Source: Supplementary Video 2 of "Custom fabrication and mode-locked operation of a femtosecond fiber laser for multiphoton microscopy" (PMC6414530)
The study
The authors build a femtosecond ytterbium fiber laser (centred at about 1060-1070 nm, 31 MHz pulse rate), couple it to a commercial laser scanning microscope, and compare multiphoton imaging with the laser in different operating modes.

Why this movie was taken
It is one of three time series, one per mode: mode-locked, partially mode-locked and non-mode-locked. Here the laser is partially mode-locked (noise-like pulses, varying from pulse to pulse), with about 56 mW average power at the sample. The specimen is an unstained brine shrimp; no dye or reporter is used, and green is multiphoton-excited tissue autofluorescence. The paper calls a similar specimen fixed, but does not say so for this one, and does not name the body part shown. Single panel, 512 x 512 pixels, 1 frame per second for 60 s (60 frames), no printed clock. Display brightness may have been raised for visibility. Scale bar 50 µm.

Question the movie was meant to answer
What are the signal and noise like in this laser mode, and do the image or the specimen change during one minute of repeated scanning?

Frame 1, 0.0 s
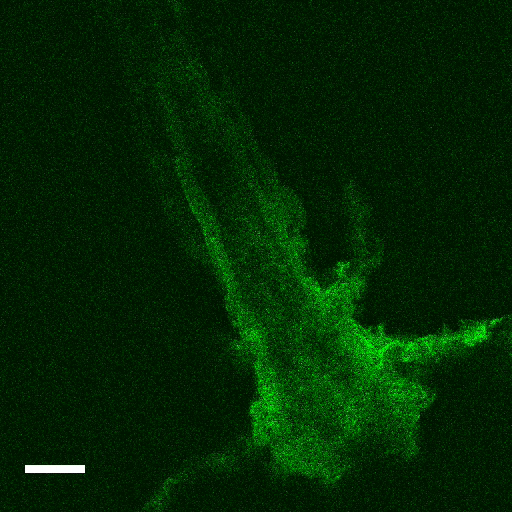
The specimen is an unstained brine shrimp, *Artemia*, a small crustacean whose epidermis secretes a thin chitin-protein cuticle around muscle, gut and blood-filled spaces. In a living animal, muscles pull on this cuticle to beat the limbs for swimming and feeding, and the heart and gut contract too. Here the signal comes from the tissue's own fluorophores. Two photons near 1060 nm deliver roughly the energy of one near 530 nm. In a preserved copepod, another small crustacean, cuticle fluoresced mainly under violet light, while muscle fibres and lipid droplets fluoresced under blue and yellow-green light (PMC5100916). Muscle, lipid, pigments and cuticle proteins are therefore all plausible sources, and one signal cannot separate them.

The part in view is a tapering, tube-like structure, about 70 µm across along its shaft and about 140 µm at its broad end, with slender side processes. It could be a limb or part of the trunk; the frame does not settle which. Its margins and the base of one process fluoresce more than its interior, as expected if the focal plane cuts a body wall around less fluorescent contents. The fluorescent margin is roughly 15 µm thick, against 1 to 2 µm for the copepod's cuticle, so it probably includes epidermis or muscle as well. The narrow end fades, probably because it leaves the focal plane. The ragged outline suggests folded or damaged tissue, and one still frame cannot show whether the animal is alive.

The repeated scans will test whether this fluorescence bleaches, or the tissue moves or is damaged, against the grainy signal in this laser mode.

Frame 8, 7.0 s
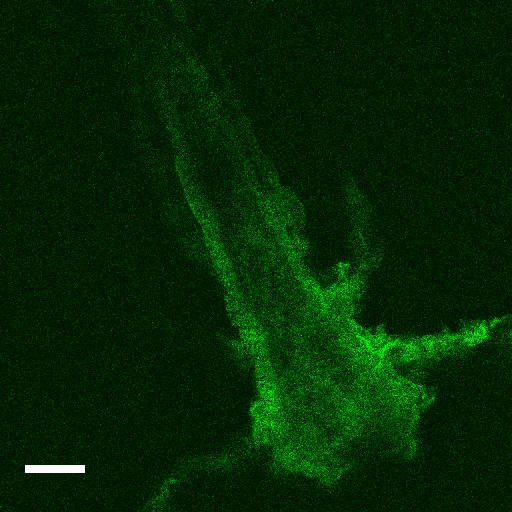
The tissue holds still over these first scans. The shaft walls, the side processes and the ragged broad end return to the same places each second, to within a fraction of a micrometre, so no muscle contraction visibly moves this part. In crabs and crayfish, small limb branches beat at about 7 to 20 per second (PMC2694168); a beat even a few times per second would distort a one-second scan differently each time. The repeating outline therefore supports truly folded or torn tissue, and a fixed, dead or quiescent specimen, though a still body part cannot tell these apart.

The small lobe at the broad end carries a thin, hooked rim from the first scans onward. Grain hides it in some scans and not in others, so it is a standing fold and not tissue being remodelled.

The autofluorescence shows no steady loss beyond frame-to-frame flicker of about 1%, so the endogenous fluorophores have not obviously bleached. Nor does the tissue bubble, shrink or develop bright scars, so no gross light or heat damage is visible yet.

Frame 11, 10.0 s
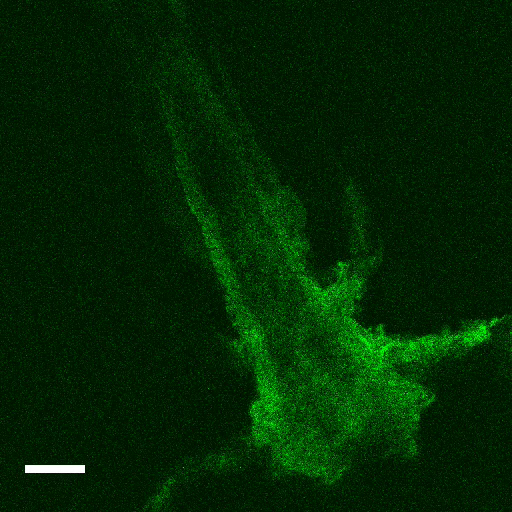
The tissue did not visibly change over these three seconds. The two walls of the shaft keep their spacing, and the side processes keep their angles, so no contraction wave or slow bending passes through this part. Gut peristalsis or a blood pulse in a living animal might shift the walls or contents, but I see no such movement. That adds modestly to the case for a fixed, dead or quiescent specimen, although small or fast movements of blood cells would be lost in the grain.

The fork on the slender process beside the shaft looks sharper in some scans than in others without a lasting trend, so it is not growth or movement.

The base of the outstretched process remains the most fluorescent region after repeated scans, probably because folded cuticle or pigment is concentrated there. Its steady signal gives no evidence yet of bleaching or of heat-induced swelling or shrinkage.

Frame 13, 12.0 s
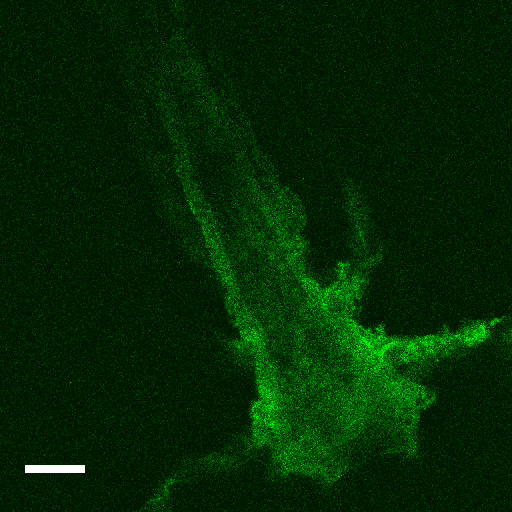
The tissue shows no lasting change, and its side processes and the outline of its broad end keep their positions, so there is still no sign of a limb stroke or contraction. The wall on the side bearing the processes, the contents of the broad end and the narrow end each flicker by only about 1 to 3% between 11 and 12 s, as grain and small changes in laser output would produce. No part of the body wall brightens at the expense of another.

A shift of the focal plane large enough to matter would soften many fold edges together, and none of the main folds does so. The optical slice therefore appears to stay at nearly the same depth, although a shift of less than about a micrometre could go unseen.

The narrow end is faint but not progressively fading, and the base of the outstretched process stays strongly fluorescent, so neither suggests bleaching.

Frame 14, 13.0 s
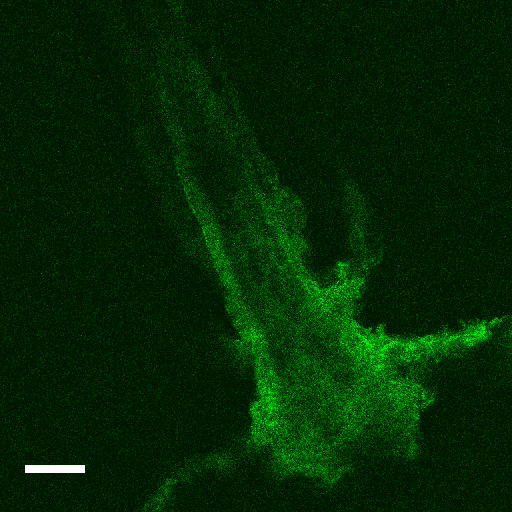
The tissue again shows no lasting change. On the process-bearing side, the shaft wall runs as a line with the rounded bulge lying outside it, and both lie where they did a second earlier. The line is not a newly formed boundary: it is part of the standing anatomy, and grain decides how easily it is seen in any one scan. Both walls and the roots of the processes keep their positions, so no contraction accompanies this scan.

The bulge is probably tissue or a fold attached outside the shaft wall, rather than contents pushed out by pressure, since neither it nor the wall changes size.

The base of the outstretched process remains strongly fluorescent. There is no sign of bleaching or heat damage, and nothing new about whether the animal is alive.

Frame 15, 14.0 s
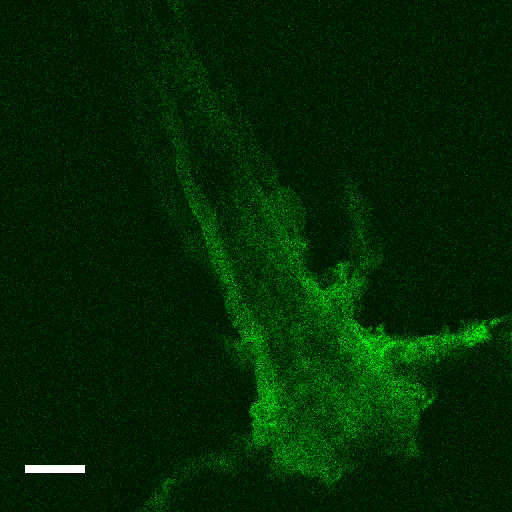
The tissue keeps its position, with the opposite shaft wall and the process roots in place, so again no contraction shows. The tuft at the root of the slender process keeps its short stalk and the lobe at the broad end keeps its hooked rim. The arch-like outline beside the stalk at 14 s lies in faint, grainy tissue and is no stronger than chance speckle, so it is not evidence that the tuft opened.

The process-bearing wall is a little harder to tell from its bulge in this scan, again within the grain. A small muscle twitch would displace the processes or their roots, and they stay put.

The base of the outstretched process still fluoresces strongly, with no scar or swelling, so bleaching and heat damage remain unseen.

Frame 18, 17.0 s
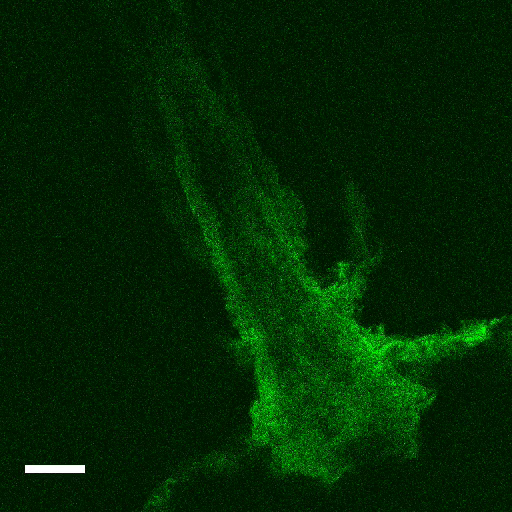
The tissue keeps its shape and position over these three scans. The process-bearing wall is a line with the rounded bulge outside it, and no bending or narrowing of the shaft accompanies it, so there is still no contraction.

The tuft at the root of the slender process remains a short stalk, and the lobe keeps its hooked rim. Thin flaps rocking in the surrounding fluid would shift their edges from scan to scan; these edges stay in place, so the folds are probably held stiffly by cuticle or by fixation rather than floating free.

The narrow end flickers by about 2%, no more than in earlier scans, and the base of the outstretched process stays strongly fluorescent. No scar or swelling appears.

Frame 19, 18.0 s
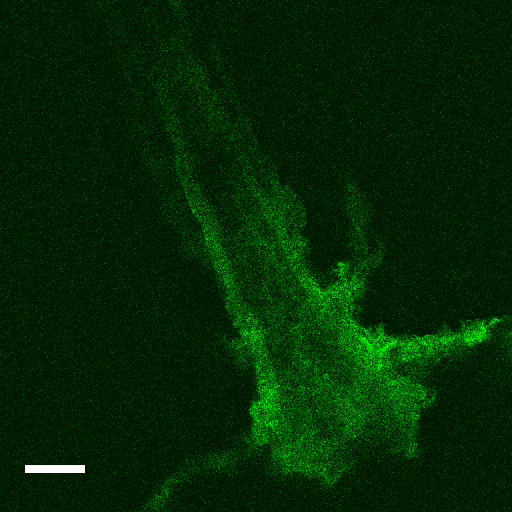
The tissue shows no lasting change in this one scan: both shaft walls and the roots of the processes stay in place, so there is still no contraction. The narrow end is as faint as before, within its flicker of about 2%, and so tells us nothing about bleaching from one second to the next.

The lobe at the broad end is somewhat less distinct, but its outline keeps its place, and the side branch of the slender process and the tuft's stalk are unchanged. The lobe lies where thin tissue is only a few times brighter than the grain, which readily rounds off so fine an edge. The base of the outstretched process remains strongly fluorescent, without a scar or swelling.

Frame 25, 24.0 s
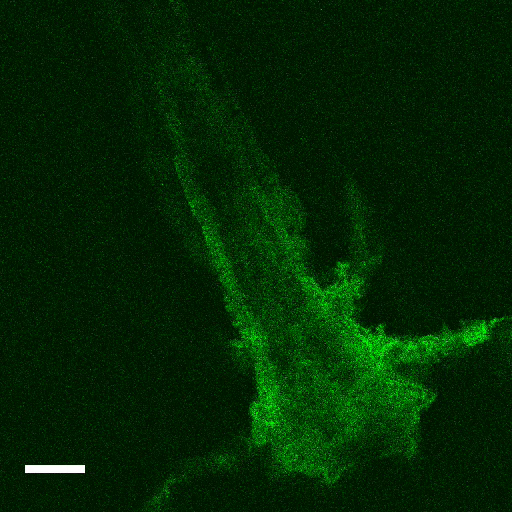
The tissue shows no lasting change over these six scans. Both shaft walls and the process roots keep their places, so the test for contraction again comes up negative and still favours a fixed, dead or quiescent specimen.

The hooked lobe is a standing fold throughout. Its apparent switches between rounded, hooked and pointed come from grain along a rim only a few micrometres thick, with no shift of the rim itself. A vibration faster than one second would leave its own mark, because each scan is drawn line by line and moving tissue would be sheared; no band of the tissue is displaced from its neighbours. A twitch much smaller than a micrometre is not excluded.

The base of the outstretched process stays strongly fluorescent, so there is still no evidence of heavy bleaching, scarring or swelling.

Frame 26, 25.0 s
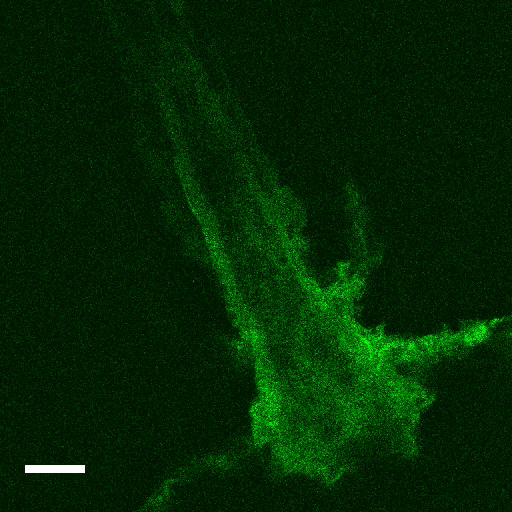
The tissue shows no lasting change in this scan. The opposite shaft wall and the roots of the processes stay in place, so no limb stroke or contraction is visible.

The lobe's hooked rim, the line of the process-bearing wall, the slender process and the small spur on the opposite wall are all still present where they were. The tip of the lobe looks blunter than a second ago, but by no more than grain would produce, so there is no tear and no retraction. A wound or a contracting flap would leave its edge in a new position.

The base of the outstretched process still fluoresces strongly, without a scar or swelling, so heavy bleaching and heat damage remain unseen.

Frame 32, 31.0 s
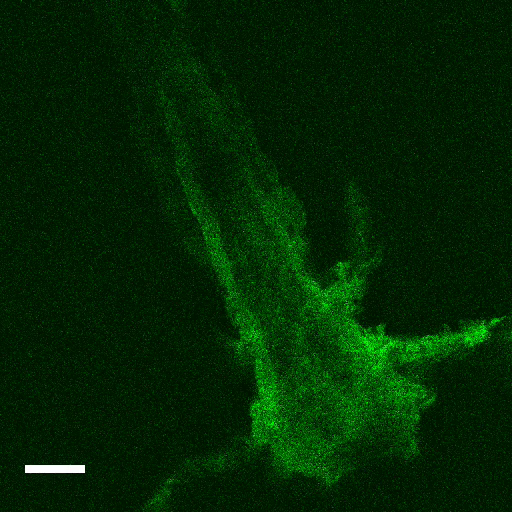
The tissue shows no lasting change over these six scans, so about half a minute of repeated exposure has produced no visible contraction or collapse. Both shaft walls, the bulge, the process roots and the hooked lobe hold their places, and the wall opposite the processes and the narrow end are no fainter at 31 s than their recent average.

Underneath the flicker, the tissue's fluorescence has slipped slightly: averaged over 20 to 29 s it is about 1.3% lower than over the first ten scans. Bleaching of the endogenous fluorophores would do this, but so would a small drift in laser output, and the movie cannot separate them.

No scar or swelling appears. Water absorbs only modestly near 1060 nm, which probably limits heating, but stable structure cannot exclude molecular damage or show whether the animal is alive.

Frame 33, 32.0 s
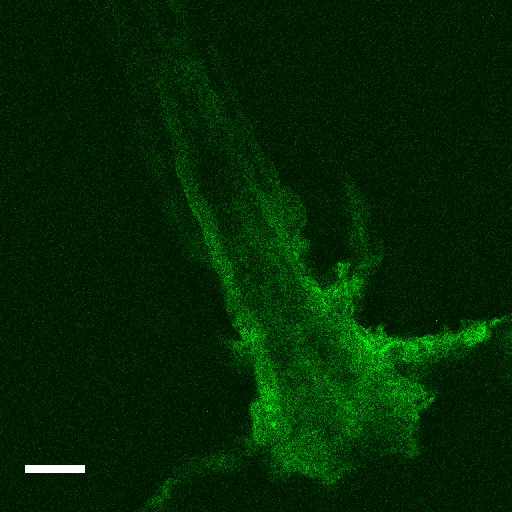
The tissue shows no lasting change in this scan. Both shaft walls, the bulge and the process roots keep their places, so there is again no stroke or contraction.

The tuft at the root of the slender process stands as a narrow upright stalk beside a second, fainter strand, and the lobe keeps its hooked rim. The stalk is traced more easily than at 31 s, but it has the same position and length, so nothing has grown or unfolded. Its persistence suggests a stiff projection such as a fold or the stump of a bristle, though its shape alone cannot say which.

The slender process and the shaft wall opposite the processes are both as fluorescent as before within their flicker, so no local bleaching shows. The base of the outstretched process remains strongly fluorescent, without a scar or swelling.

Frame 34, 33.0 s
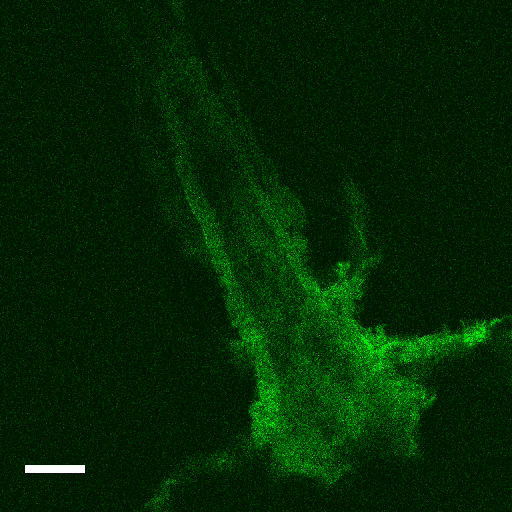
The tissue shows no lasting change in this scan. Both shaft walls and the process roots hold their positions, so there is again no contraction.

The process-bearing wall is a line with the rounded bulge outside it, and the shaft interior and the contents of the broad end keep their brightness to within about 1% of their recent level. The interior is dimmer than the walls in every scan so far, so the contrast belongs to the anatomy, a more fluorescent wall around dimmer contents, and not to a change in the depth of the slice.

The tuft's stalk ends in a small knob, again in the same place. The wall opposite the processes is continuous and no fainter than at 32 s. No scar or swelling appears.

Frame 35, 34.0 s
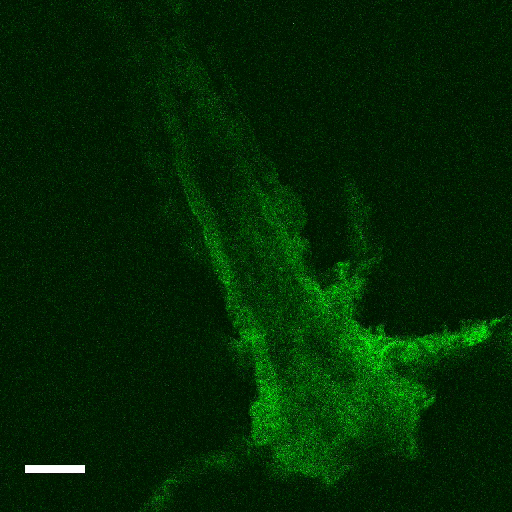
The tissue shows no lasting change in this scan. The shaft, the tuft's knobbed stalk and the process roots keep their positions, so again no contraction is visible.

Both sides of the body wall keep their outlines. A tilt of the specimen would sharpen one side of the tube while blurring the other, and the contrast of the two wall lines does not diverge in this way beyond the grain.

At the root of the outstretched process, a curved rim surrounds a darker pocket, probably a fold of cuticle or the edge of a hollow joint. It occupies the place it has held in earlier scans. The slender process is faint, as before. No scar or swelling appears.

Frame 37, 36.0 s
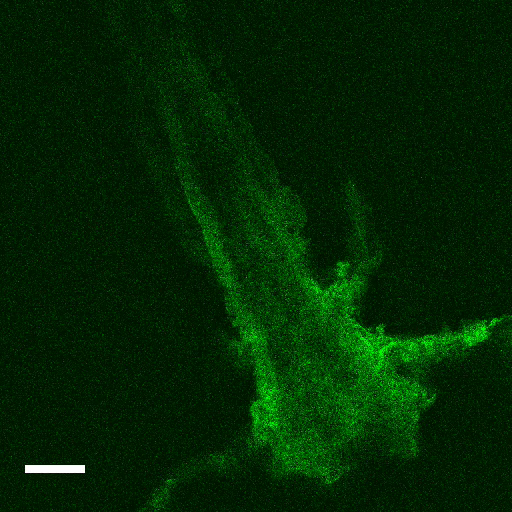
The tissue shows no lasting change over these two scans. Both shaft walls and the process roots keep their places, so there is again no stroke or contraction.

The process-bearing wall and its bulge, the lump on the opposite wall and the curved rim at the root of the outstretched process are all present in both scans, and their small differences stay within the grain. The rim's fixed position supports a real fold or joint edge. The lump's dim centre is also seen when scans are averaged, so it may be a folded or partly hollow flap of the margin, although one optical slice cannot show what encloses it.

The lump and the root stay strongly fluorescent. No scar or swelling appears.

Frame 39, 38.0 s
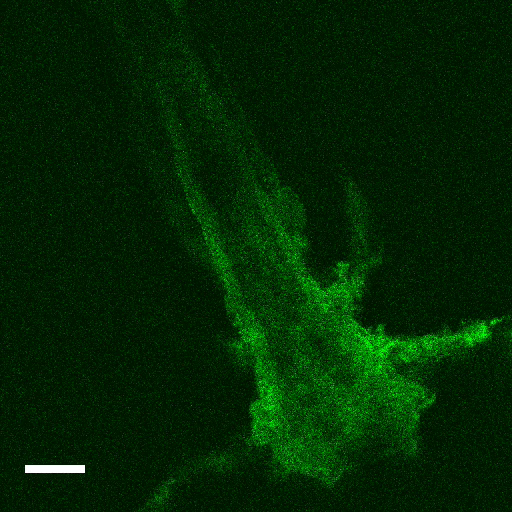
The tissue shows no lasting change over these two scans. Both shaft walls and the process roots keep their places, so again no stroke or contraction is visible.

The shaft looks like a tube in section, with the process-bearing wall and its bulge on one side, the opposite wall on the other and dimmer contents between, as before. The interior has not darkened, and the narrow end can be followed to about the same distance. Faint wall that stays traceable this late argues against heavy bleaching there.

The curved rim at the root of the outstretched process is especially clear at 37 s and lies in the same spot at 38 s, as a fixed fold or joint edge would. No scar or swelling appears.

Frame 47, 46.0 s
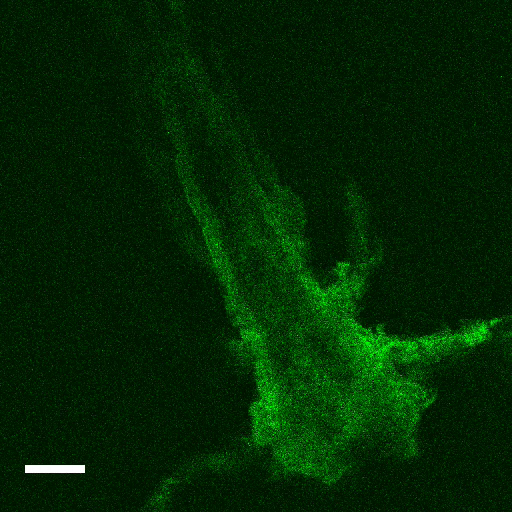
The tissue shows no lasting change over these eight scans, the longest stretch yet without a contraction. Both shaft walls, the bulge, the tuft's knob and the process roots stay in place. The knob and the rim at the root of the outstretched process persist in the same spots, so both are probably fixed folds or stiff projections of the cuticle. The shaft walls are as sharp at 46 s as before, within the grain.

The tissue's fluorescence averaged over 30 to 39 s is about 1.4% below that of the first ten scans. If the fluorophores sit in cross-linked cuticle, muscle or lipid held by fixation, diffusion could not readily replace bleached ones, and losses should accumulate with each scan. So small a decline means that each scan removes very few, or that the laser output drifted slightly; the movie cannot tell these apart. No scar or swelling appears.

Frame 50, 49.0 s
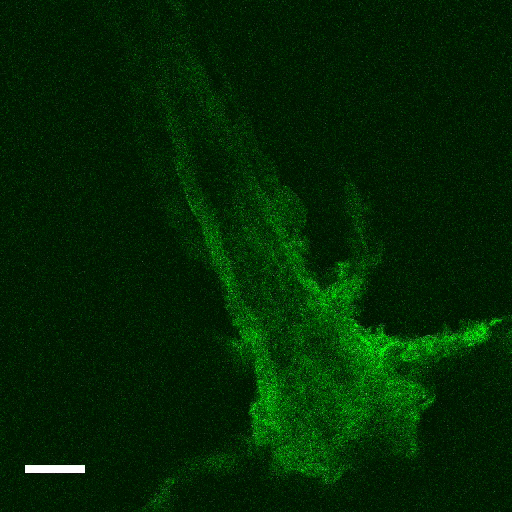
The tissue shows no lasting change over these three scans. Both shaft walls, the tuft's knob and the process roots keep their places, so no stroke or contraction appears, and a fixed, dead or quiescent specimen remains the best reading.

The process-bearing wall is a line at 49 s with the rounded bulge outside it, and its contrast does not differ from that at 46 s beyond the grain. Neither the wall nor the bulge has thickened, so heat or osmotic swelling of the tissue does not show. The slender process is still traceable as a fine strand.

The root of the outstretched process still fluoresces strongly, and its curved rim remains in place, as a fixed fold or joint edge would. No scar or bubble appears.

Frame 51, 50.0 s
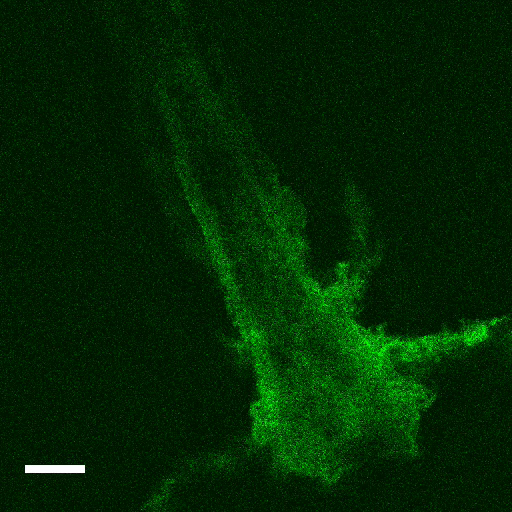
The tissue shows no lasting change in this scan. Both shaft walls, the tuft's knob and the process roots hold their places, so there is still no contraction.

The process-bearing wall and bulge, the slender process and the curved rim at the root of the outstretched process all match the preceding scan within the grain. The rim's return in the same spot again fits a fixed fold or joint edge.

The narrow end is no fainter than before, so even the weakest tissue in view gives no sign of sudden bleaching. No scar or swelling appears.

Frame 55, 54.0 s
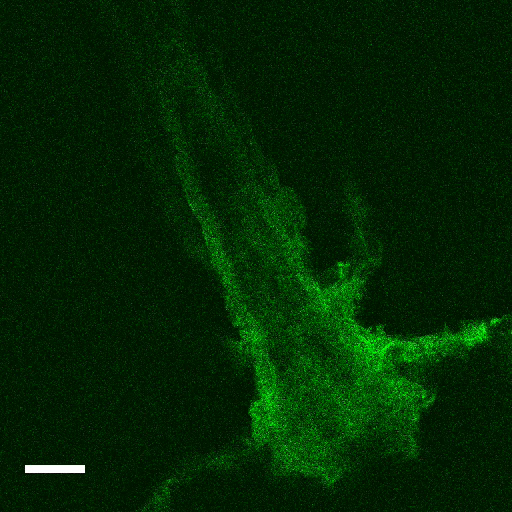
The tissue shows no lasting change over these four scans. Both shaft walls and the process roots keep their places, so there is still no stroke or contraction, and the fixed, dead or quiescent reading stands.

The process-bearing wall with its bulge and the curved rim at the root of the outstretched process persist through all four scans. The tuft shows a narrow stalk with a small crosspiece. The same shape has stood there since the start, emerging from the grain in some scans better than in others, so this is a fixed projection and not growth.

The faint strand beyond the broad end, opposite the outstretched process, can be traced nearly to its junction with the body. Such weakly fluorescent tissue remaining visible this late argues against a large bleaching loss there. No scar or swelling appears.

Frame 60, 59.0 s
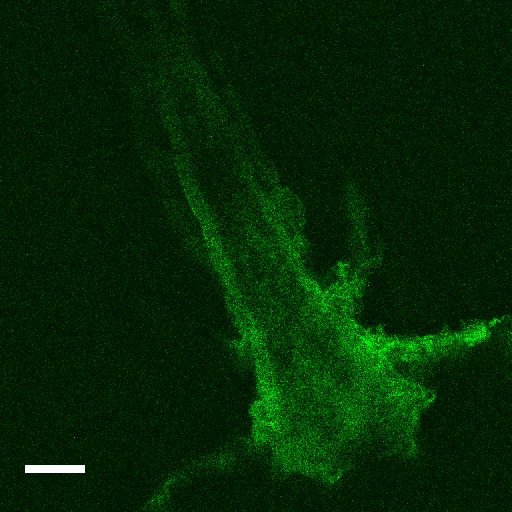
The tissue ends the minute without a visible contraction or lasting change of shape. Across these last five scans both shaft walls, the bulge and the process roots stay in place, and at no time in the minute has any of these parts moved by more than about 0.4 µm, which is no more than the grain itself produces. Such stillness favours a fixed, dead or quiescent specimen but cannot tell which.

The line of the process-bearing wall, the tuft's stalk and crosspiece, the hooked lobe and the curved rim at the root of the outstretched process are all still present, so the folds seen at the start have survived unaltered.

The last ten scans average about 2% less fluorescence than the first ten. Weak and strong regions lose a similar fraction, as slight bleaching or a small drift in laser output would produce. No scar, bubble or swelling has appeared, so a minute of scanning caused no gross damage and no large bleaching; molecular damage remains untested.

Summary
The unstained brine shrimp part fluoresces through its own molecules, which could lie in muscle, lipid, pigment, cuticle or several of these. A fluorescent wall about 15 µm thick, much thicker than the 1 to 2 µm cuticle of a copepod (PMC5100916), encloses a dimmer shaft interior and carries slender side processes, so the wall probably includes epidermis or muscle. In a living *Artemia*, muscles pulling on the cuticle would bend such a part, but from 0 to 59 s no measured part moves by more than about 0.4 µm, a limit set by the grain. This favours a fixed, dead or quiescent specimen without telling which.

The folds are fixed. The lobe at the broad end has a hooked rim, the tuft a stalk with a crosspiece, and the process-bearing wall a bulge outside it, in averages from the start, middle and end of the minute. Their apparent changes in single scans are what grain produces on faint, thin edges; neither rocking flaps nor a focus shift is needed, although a shift below about a micrometre could go unseen. The root of the outstretched process stays strongly fluorescent throughout, and no bubble, scar or swelling appears.

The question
The signal is strong enough to show walls, folds and processes, but single scans are grainy: tissue stands only about 1.7 times above the noise at a typical point, against about 3 in the companion mode-locked series of the same part. Laser power may differ between the series, so pulse irregularity is not isolated as the cause. Most of this noise is point-to-point grain; whole-frame brightness flickers by only about 0.7%.

The specimen does not change visibly. Its fluorescence falls by about 2.5% over the minute, against about 1% in the mode-locked series. Bleaching or laser drift could explain this, and an independent power record would separate them. The companion non-mode-locked series shows what damage looks like here: saturated bursts appear from the first scan and spread, and the part is no longer recognisable by about 50 s. Nothing similar occurs in this movie. Molecular damage and viability need separate tests.

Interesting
First, the root and outer part of the outstretched process fluoresce more than the shaft (0, 38 and 59 s). Thick or more cross-linked cuticle, pigment, muscle or stacked folds could cause this. I am confident of the pattern but unsure of the cause; emission spectra, lifetime imaging and a depth stack would help separate them.

Second, the outstretched process has a toothed margin on the side facing the shaft's narrow end, in the same place throughout and in the mode-locked series. The teeth could be spines or bases of setae, the bristles limbs use for feeding and sensing, or torn cuticle. I am confident they are real but not of what they are; electron microscopy or a chitin stain would show their form.

Third, extra layers lie outside both shaft walls. When scans are averaged, the faint haze beyond the wall opposite the processes becomes a scalloped band about 25 µm wide. On the process-bearing side, toward the narrow end, a granular layer is separated from the wall by a thin dark gap and runs into the rounded bulge. They could be integument lifted by moulting or fixation, or parts of the body above or below the focal plane. The layers are real, but my confidence in their identity is low; a depth stack with chitin and nuclear stains, compared across moult stages, would test this.

